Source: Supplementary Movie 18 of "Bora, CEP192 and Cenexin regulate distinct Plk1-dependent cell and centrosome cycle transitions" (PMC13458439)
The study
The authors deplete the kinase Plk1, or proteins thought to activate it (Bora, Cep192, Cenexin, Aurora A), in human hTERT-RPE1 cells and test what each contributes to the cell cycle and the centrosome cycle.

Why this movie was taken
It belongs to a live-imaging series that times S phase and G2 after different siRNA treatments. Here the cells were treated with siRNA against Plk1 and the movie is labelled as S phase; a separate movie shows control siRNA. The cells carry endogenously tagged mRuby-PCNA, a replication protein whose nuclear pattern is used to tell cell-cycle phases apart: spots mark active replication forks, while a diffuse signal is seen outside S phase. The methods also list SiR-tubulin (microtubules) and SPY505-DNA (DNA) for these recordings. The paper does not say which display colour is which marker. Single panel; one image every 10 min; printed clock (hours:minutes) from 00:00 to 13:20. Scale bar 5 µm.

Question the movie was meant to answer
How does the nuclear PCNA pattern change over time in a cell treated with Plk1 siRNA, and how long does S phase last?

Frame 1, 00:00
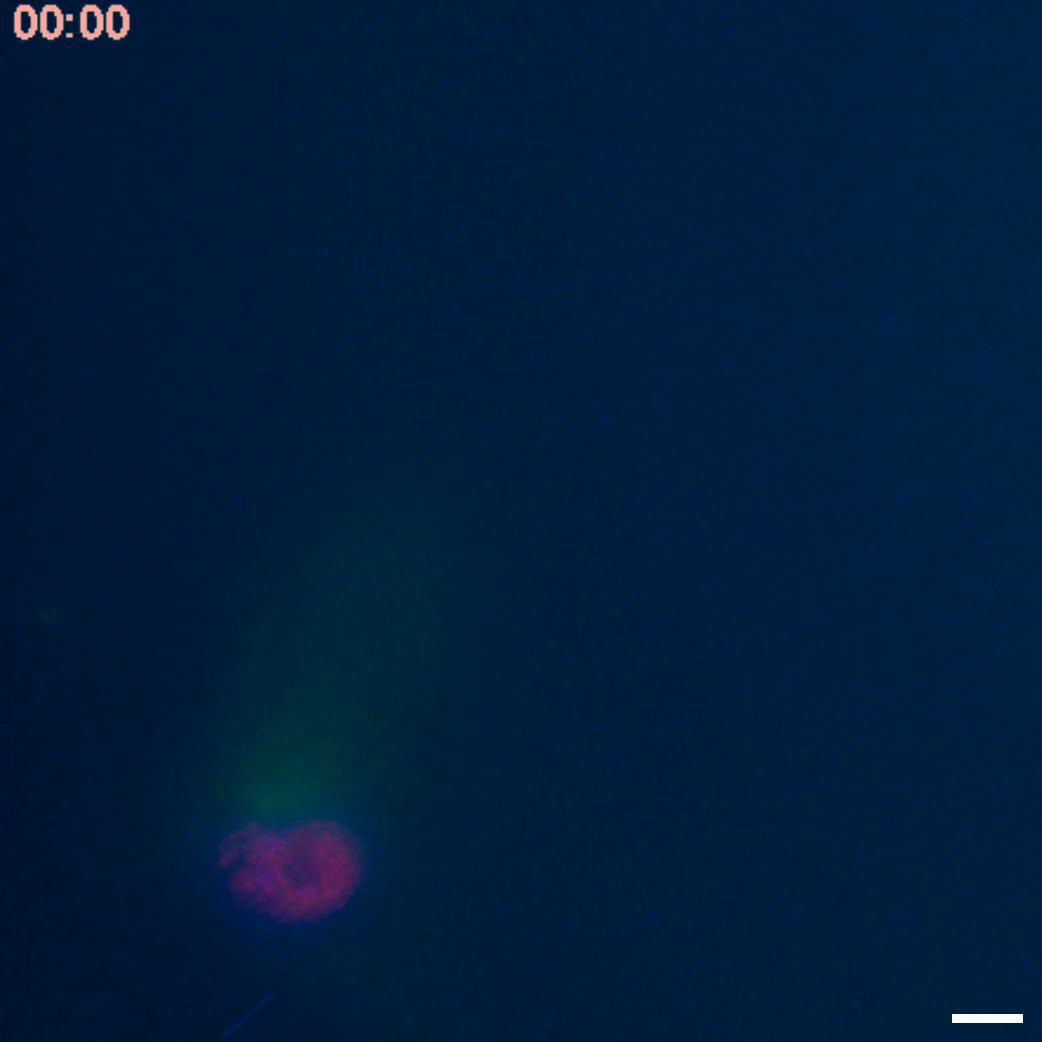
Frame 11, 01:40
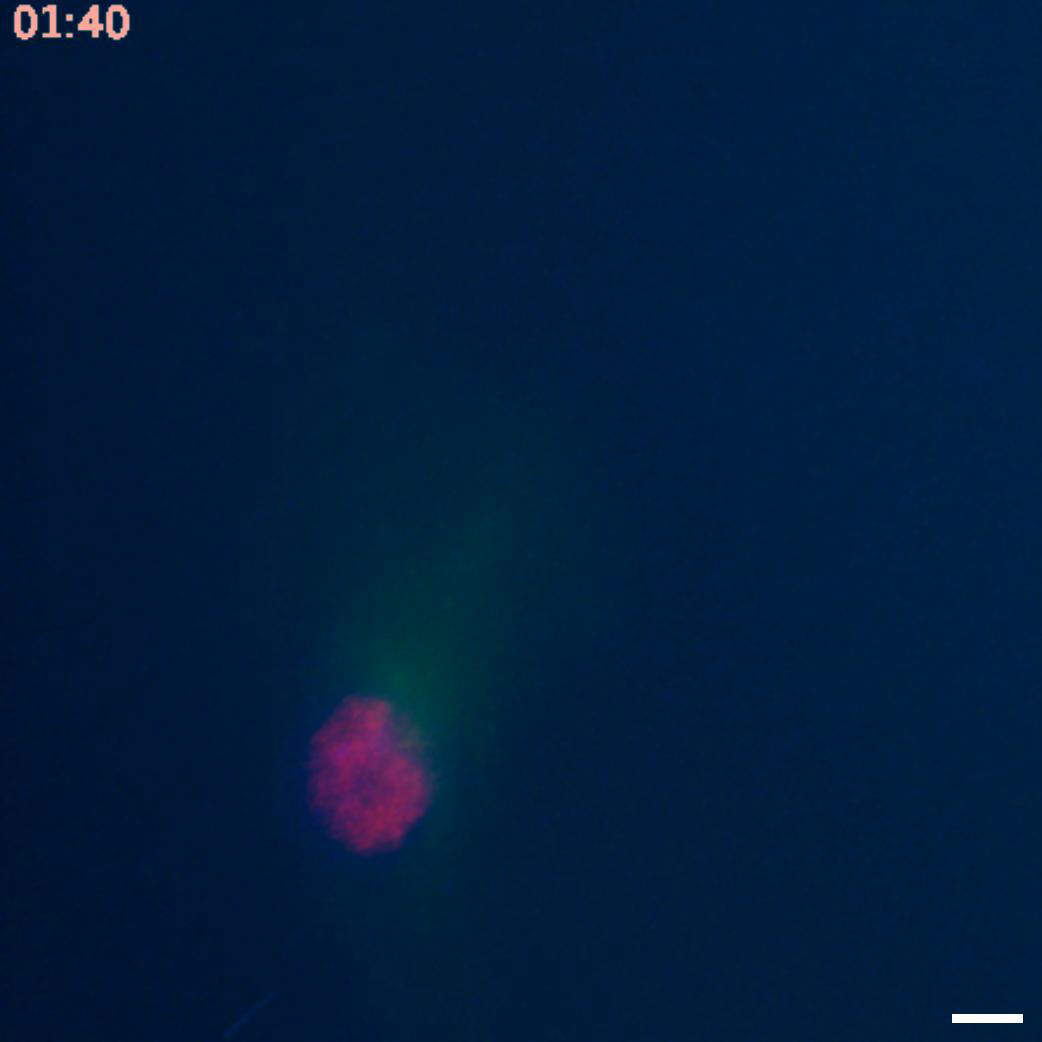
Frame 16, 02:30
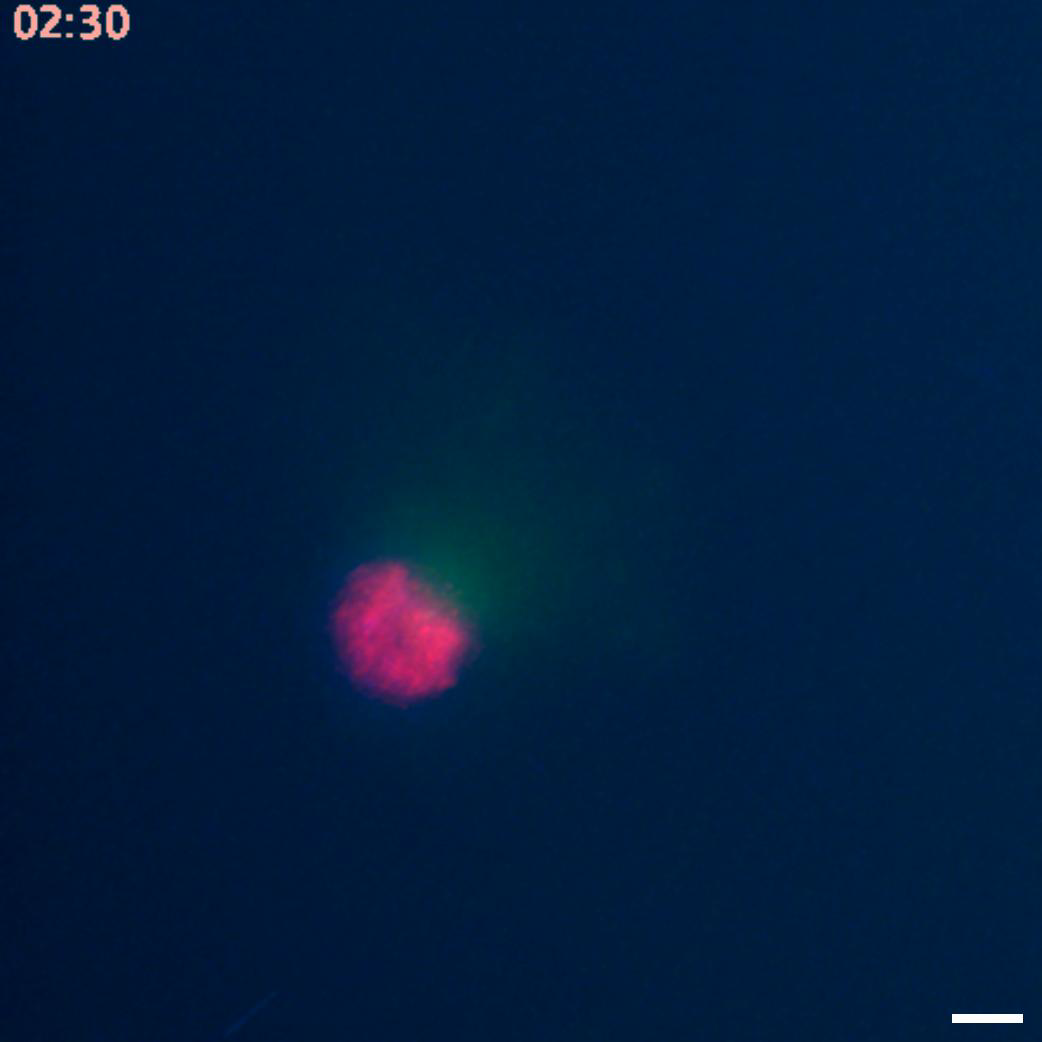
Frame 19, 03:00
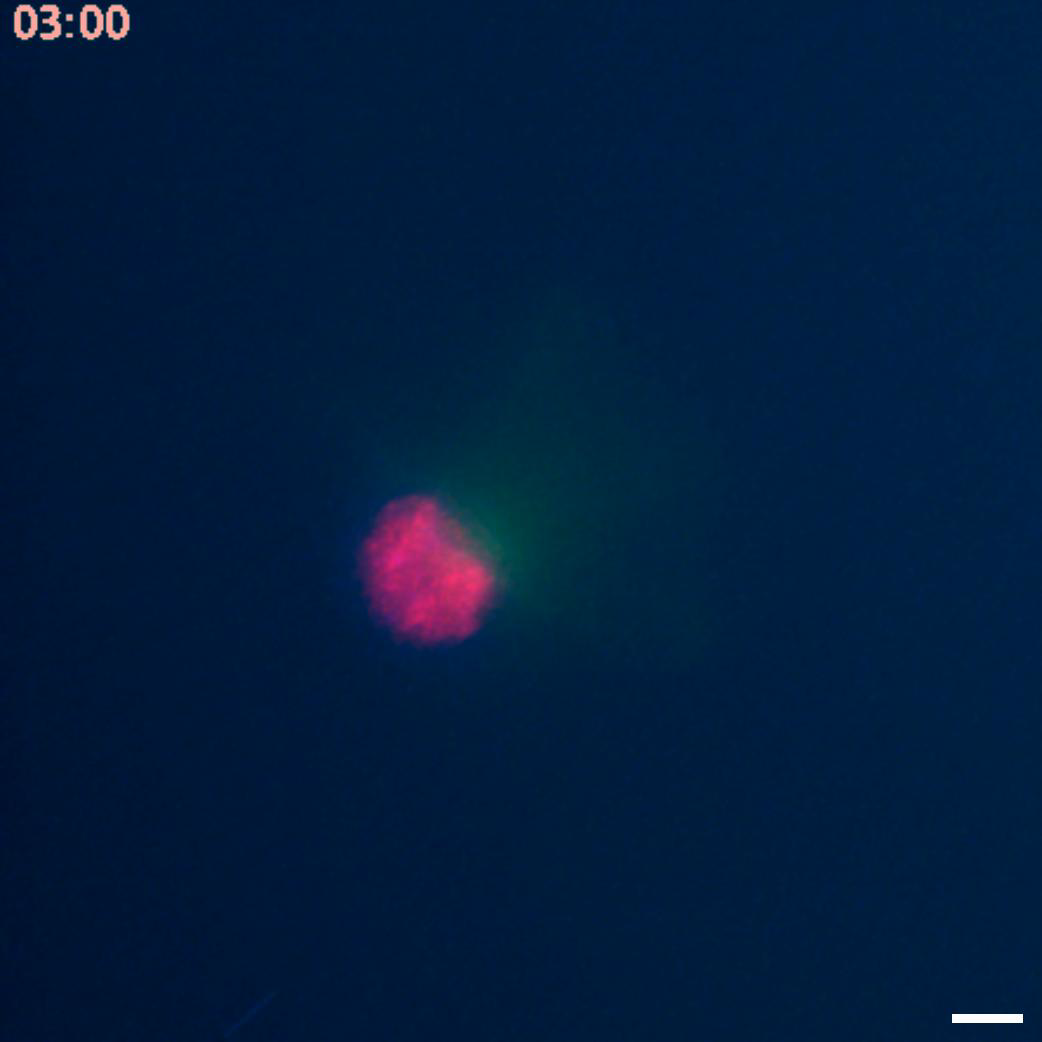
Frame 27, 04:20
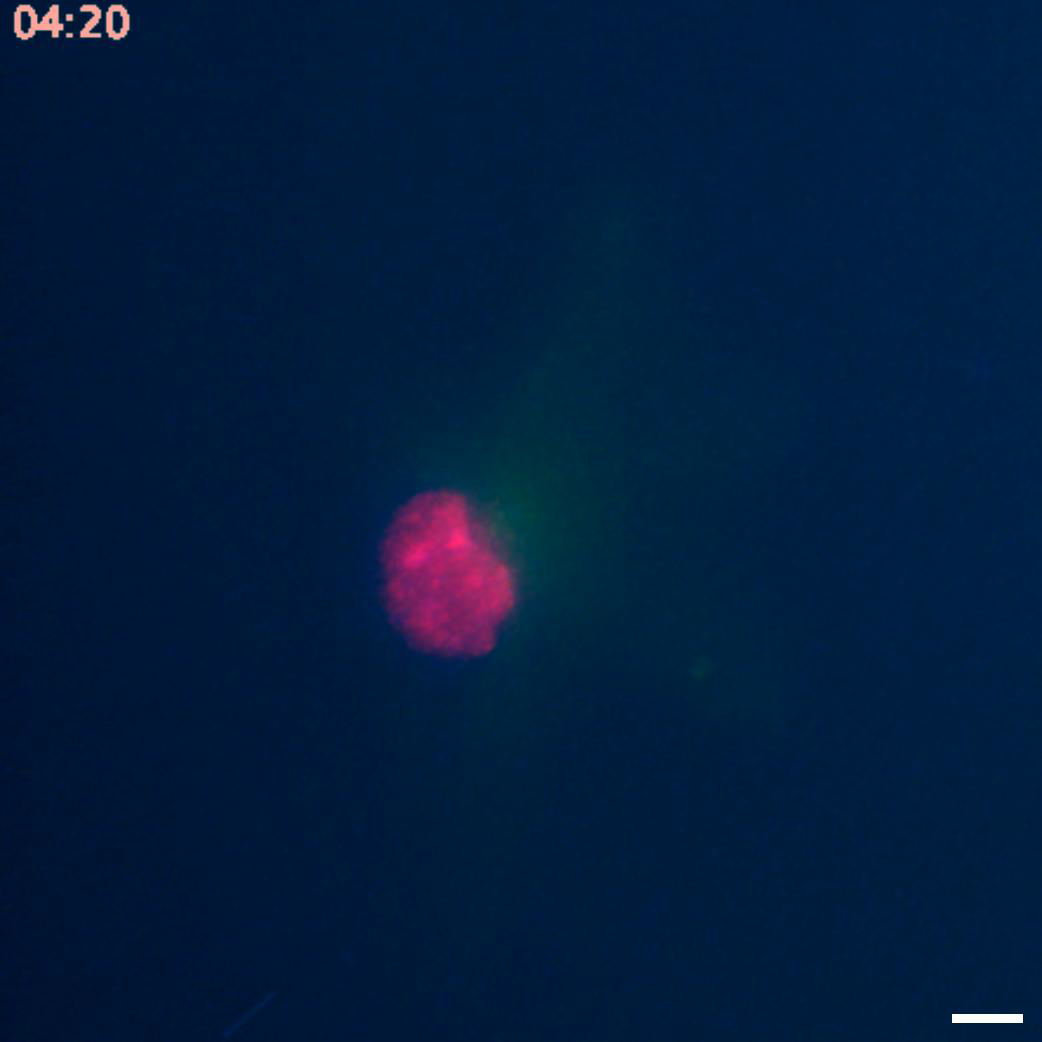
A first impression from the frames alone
The same two dense-chromatin sites gain PCNA among the first and lose it among the last. Frames: the two spots carry little extra PCNA until about frame 21, become the most persistent PCNA patches by about frames 25-30, lie inside the growing mass in late S, and hold or adjoin the last strip and last strong focus at frames 75-80. Established: compact heterochromatin normally replicates late and briefly, so enrichment over more than 8 h at one location is not the textbook pattern. Inference: successive domains around a dense core may fire in turn, with the core last. Alternatively, clamps stay bound there, repair is under way, or early-firing DNA lies just above or below the spot. A fold or thicker region could add a constant optical excess, but would not explain PCNA changing while the DNA signal hardly does.

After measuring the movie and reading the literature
One DNA-dense spot keeps replication protein for hours
In one Plk1-depleted cell, one of two DNA-dense spots stays beside extra replication protein for hours and the other gains it only in intervals, and both are richest in it, for their DNA, near the end of S phase, as ordinary late copying of compact DNA would give.

Compact DNA usually replicates late. The first reader saw two DNA-bright spots that seemed to gain PCNA early and hold it for over 8 h in one cell treated with Plk1 siRNA. Several decisive tests cannot be run here: depth, colour registration, and PCNA per DNA in a control. Everything below is one cell.

The two blue spots are real. They are brighter than the nuclear median in all 81 frames, including frame 1, before red is bright. That blue is DNA is inferred.

Their histories differ. Spot B, by the notch, is above its own diffuse, end-of-movie level in all 7 windows from frame 25 to 78 and carries the last focus. Spot A is above its own in only 5 of 11 windows: it falls back to baseline in frames 37-50, rises again, and is at baseline from about frame 75. Continuous enrichment therefore holds for at most 1 of 2 spots. Neither was first: several other peaks exceeded both in frames 1-24, although A was already in the top tenth of pixels by frames 11-24.

PCNA per DNA gives a mixed answer. Against the trend of the rest of the nucleus, both spots lie below in 8 of 8 windows to frame 67, then above in 3 of 3 (B) and 2 of 3 (A) of the last S-phase windows. This suits late copying. However, both are also below the trend when PCNA is diffuse, so part of the deficit is not about timing. And compared with other DNA-bright pixels, B has 1.22-1.26 times more PCNA in frames 25-58. Frames 59-67 are heavily saturated.

A fixed excess exists: both spots read about 1.3 times the median with diffuse PCNA, and a blue band joins them, compatible with a fold. It cannot explain all of B's change. The nearest PCNA peak is about 0.6 µm from B, so neighbours that overlap in a flat image, with the dense site itself last, are a reasonable inference, untested.

Long-lived late patches also appear, by eye, in control Movie 7 and Movie 13. They show that such patches do not need Plk1 siRNA, but not that they sit on dense DNA.

Fig. 3 gives PCNA stills and phase lengths only. Replication machinery at the borders of compact heterochromatin from mid to late S is published, as is spread to neighbours.

Verdict: real spots; a long history at one, not both; most likely ordinary late replication in a long S phase. Slow copying or clamp retention at B is not excluded.

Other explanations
Sub-question within the main explanation: neighbours around one dense core firing in turn, core last. Fits B's offset peaks and late per-DNA rise; a flat image cannot separate a shell from DNA above or below. Cannot tell; about even.
Alternatives to it, with the main 70% these sum to 1:
1. Early and mid-S replication within the dense site itself, i.e. a mixed or decondensed domain (about 12%). For: B above other DNA-bright pixels in f25-58. Against: offset PCNA peak.
2. Purely optical or fold artefact (about 10%). For: blue band between the spots 1.2-1.4 against 1.05-1.18 at flanks, notch position. Against: B changes from 1.09 to 2.04x.
3. Clamp retention or repair (about 5%). For: B's length. Against: A's gap, both spots lose PCNA by S end. No repair marker.
4. Plk1-specific heterochromatin defect (about 3%). No usable control. Against: long-lived late patches in Movies 7 and 13 by eye.
Channel bleed: not favoured; blue spots precede red, late foci give little blue.

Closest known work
Nearest: PMC6949026 (opened, passages). Live PCNA with labelled heterochromatin in mouse cells: replication machinery often at the borders of compact heterochromatin, major satellite domains replicating from mid to late S. Same: hours of PCNA beside dense DNA. Differs: mouse, confocal, no Plk1 loss. Left as new: only a single human siPlk1 cell's two-spot history, with no mechanism.
PMC4829661 (opened, passages): model; most heterochromatin replicated by fronts entering from adjacent zones. Differs: simulation, HeLa-based.
PMC2851568 (opened, passages): foci active in consecutive intervals are neighbours, each busy 1-2 h. Differs: not followed at a dense spot.
PMC4829660 (opened, passages): PCNA stages, bright late clusters, replicon lifetime about 57 min in human cells.
PMC3447815 (opened, one passage): foci do not move; at nucleoli some resolve while new ones appear.
PMC10442229, PMC3695353 (not opened, abstract openings only): late replication of the inactive X; a possible but untested identity.

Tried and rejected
First greedy tracker lost A at about f66-71; replaced by a joint path search. Tubulin at the spots could not be normalised (NaN). Control patch in Movie 7: tracker wandered and left the patch near f18-19 (87% of median there), and its blue gave no stable ratio; its f10-26 presence is by eye. Persistence map: A and B are not unique, 10.6% and 4.2% of nuclear pixels persist as well in f25-50. Held-out positions reduce same-frame picking bias and soften the per-DNA deficit from a check.

